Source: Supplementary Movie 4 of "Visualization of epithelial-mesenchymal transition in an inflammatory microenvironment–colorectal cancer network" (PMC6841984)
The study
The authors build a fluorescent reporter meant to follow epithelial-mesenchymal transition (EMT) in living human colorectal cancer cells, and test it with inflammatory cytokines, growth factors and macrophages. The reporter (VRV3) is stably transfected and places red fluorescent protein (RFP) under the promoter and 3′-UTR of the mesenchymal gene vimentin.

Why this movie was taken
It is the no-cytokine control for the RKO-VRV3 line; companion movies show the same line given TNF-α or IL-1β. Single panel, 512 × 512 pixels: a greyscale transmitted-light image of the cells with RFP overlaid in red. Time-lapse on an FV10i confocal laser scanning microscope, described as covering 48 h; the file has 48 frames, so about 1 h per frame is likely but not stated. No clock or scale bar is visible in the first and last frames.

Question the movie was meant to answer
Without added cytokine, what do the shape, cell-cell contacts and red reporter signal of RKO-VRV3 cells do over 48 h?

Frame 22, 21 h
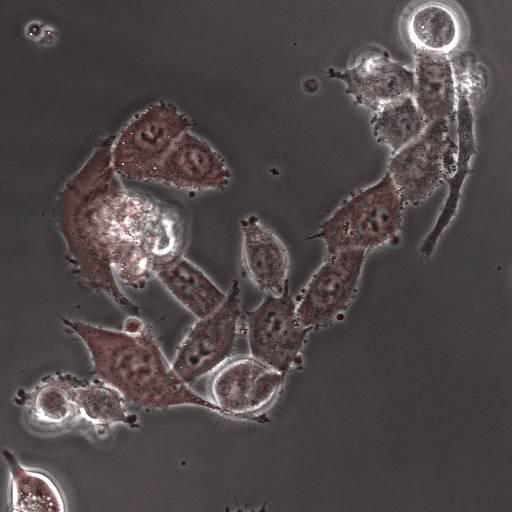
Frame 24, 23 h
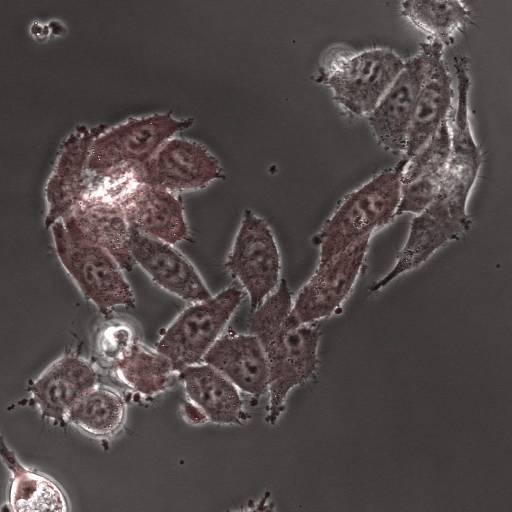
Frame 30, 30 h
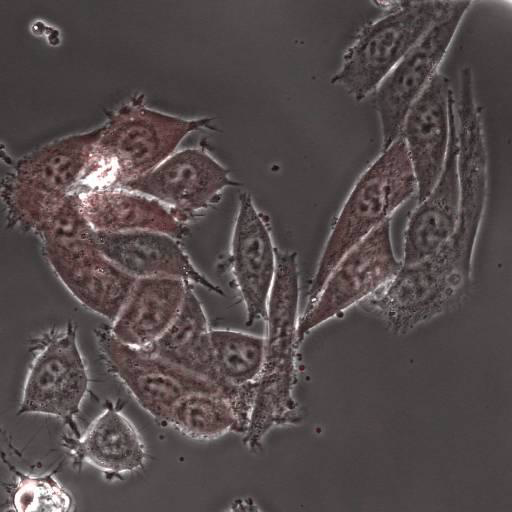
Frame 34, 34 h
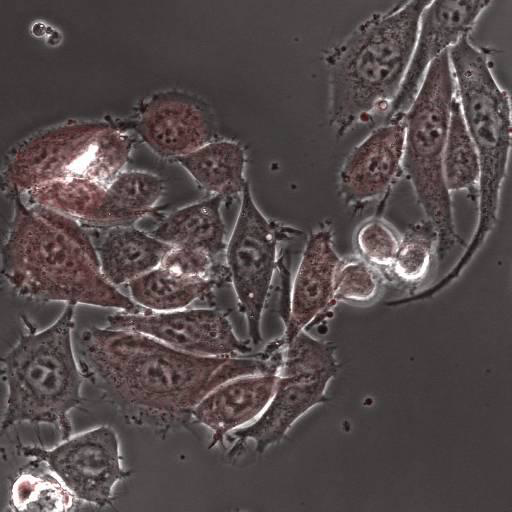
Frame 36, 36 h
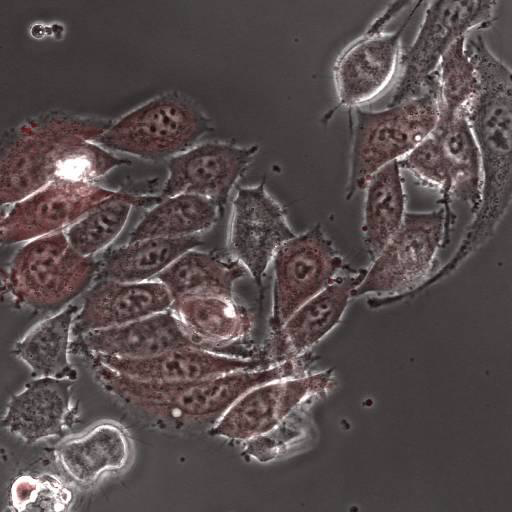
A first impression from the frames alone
RFP-positive cells concentrate around the corpse and some brighten over hours. Frames: at 26-31 h the cells touching the remains carry visibly more RFP than the wedged dim cell, the isolated lower sisters and the distant group. A labelled cell at the remains brightens from 30 to 34 h, and the clearest RFP-positive cells at 36-40 h lie on the same side. Inference: a dying cell may locally raise reporter in survivors, through uptake of RFP-containing debris or through released damage signals such as IL-1 alpha or HMGB1 acting on the vimentin promoter or 3'-UTR. Established work links IL-1 signalling to EMT-like programmes, so a no-cytokine control could carry its own local inflammatory signal. Alternatives are inherited higher reporter level, immigrant cells at the field edge, crowding or thickness, and scattered light from the bright debris.

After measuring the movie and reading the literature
Redder cells around one corpse, cause open
After one bright red cancer cell died, the living cells touching its remains mostly kept or raised their red reporter signal while cells farther away faded, but all four neighbours that could be followed back were already moderately red before the death, so this single event cannot show that the corpse was the cause.

First, what cannot be tested. The claim that a dying cell raises the reporter in its neighbours needs repeated deaths in untreated RKO cells, ablation, receptor block, or a readout separating synthesis from uptake. There is one usable event and no replicate control movie.

What is seen: the very bright cell lyses between frames 21 and 22. Over the next ten hours, living cells bordering its remains are redder than cells 100-150 px away. Cell D rises from about 20 to 30 units around frames 30-33, and A1 from about 15 to 21; A2 drifts up by about 2. So the first reader's description is right.

Were these cells already redder? Partly. All 4 of the 4 neighbours that can be followed back were at 17-18 before the death, so much of their redness was there already. Of five bordering cells, one stayed flat and one faded from 17.5 to 14.3 and then 7.6. D's step between frames 30 and 32 came with a 27 per cent smaller outline and an integral of 70k and 72k; later values of 67-88k lie close to an outline error of 15-26 per cent. D then rounds up at frame 39, so growth before division can contribute.

One measurement goes against an ordinary reading. Over the same windows the far lower group fell from 22.3 to 15.9 to 12.3 and the lower-left sisters from 9.5 to 5.1 to 1.8, while 3 of 5 bordering cells ended higher. The far group was redder than the neighbours before the death and dimmer afterwards, and the distance profile steepened between frames 21 and 26. This divergence fits a local effect. It also fits families of cells drifting apart, stray light from debris reading 16-28 units, or misassigned cells across frames 21-24.

Uptake gets little direct support: about 613k units vanished at lysis with no rise in cluster mean over the next two frames, though a small later transfer is possible. The second corpse has dim neighbours, but they belong to an already dim area.

I put 0.6 on persistent pre-existing differences plus shape and growth, and 0.2 on a corpse-dependent effect of any mechanism. Related persistence and dying-cell HMGB1 raising vimentin are both published in other cells. The source paper appears to print this field in Figure 2a without comment.

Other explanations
1. Damage-signal induction from the corpse, 0.12. For: near cells hold or rise while far cells fall; the reporter responds to IL-1 beta. Against: C touches the remains and falls, B is flat. Cause untested.
2. Uptake of RFP or debris, 0.08. For: D and A1 lie on the debris. Against: after about 613k units are lost at lysis, cluster mean goes from about 15.0 to 13.3 and 13.3 in the next two frames; red looks diffuse. A few per cent of the lost signal would suffice, so not excluded.
3. Overlap or stray light from debris as main cause, 0.10. For: unsaturated pixels around the remains read 16-28 in frames 24-38, near the level of the neighbours, and D's outline touches them. Against: D stays at 24-31 in frames 37-41, off the debris.
4. Other, 0.10: wrong identities across the one-hour gap, edge immigrants for A2, or faster dilution, flattening or drift of reporter in the far families. The lower-left cell's area rose from 2136 to 3666 px but its integral also fell, 13.2k to 5.6k, so flattening alone does not explain that fall.

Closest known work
PMC5883315 (opened), nearest for the first reader's idea: irradiated dying pancreatic cancer cells release HMGB1, which raises vimentin and N-cadherin in living cancer cells. Differs: mass killing, soluble medium, another cancer, protein assays.
PMC6418128 (opened), nearest for the preferred reading: transcriptional levels correlate between sisters and pass from mother to daughter in mouse embryonic stem cells. Differs in cells, genes and reporter.
PMC6841984 (source, opened): same reporter; induction by added cytokine or LPS-stimulated macrophages.
PMC4446854 and PMC3442192: openings only; dying colorectal cells and proliferation; IL-1 alpha from necrotic cells.
Left as new: only the single-cell time course around one spontaneous lysis, n = 1.

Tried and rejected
My first version said neighbours simply stayed as before and scored the interpretation not supported; comparing near and far tracks over the same windows went against that, so it was narrowed. Background drift: rejected. Step rise at lysis: not seen in the first two frames. Second corpse: cells 45-100 px away read -0.5 to 1.3, but they are in the region of the already dim lower-left family (9.5 at frame 21) and not in contact, so this is a weak negative. Distance from corpses in movies 1, 5, 6: detector also picks mitotic cells; reporter silent or saturated. Integrals for A2 (62k, 94k, 113k, 75k, 73k at frames 25, 32, 34, 35, 36) vary too much with outline to use; B's was 64.8k, 40.6k, 39.6k and 46.0k, and the frame-22 outline probably includes more than later ones. D in frames 26-28 hidden by debris. Disc misplacements discounted: A at frame 19, C at frame 36. Cannot be run here: ablation, receptor block, mRNA readout, replicate control movies.

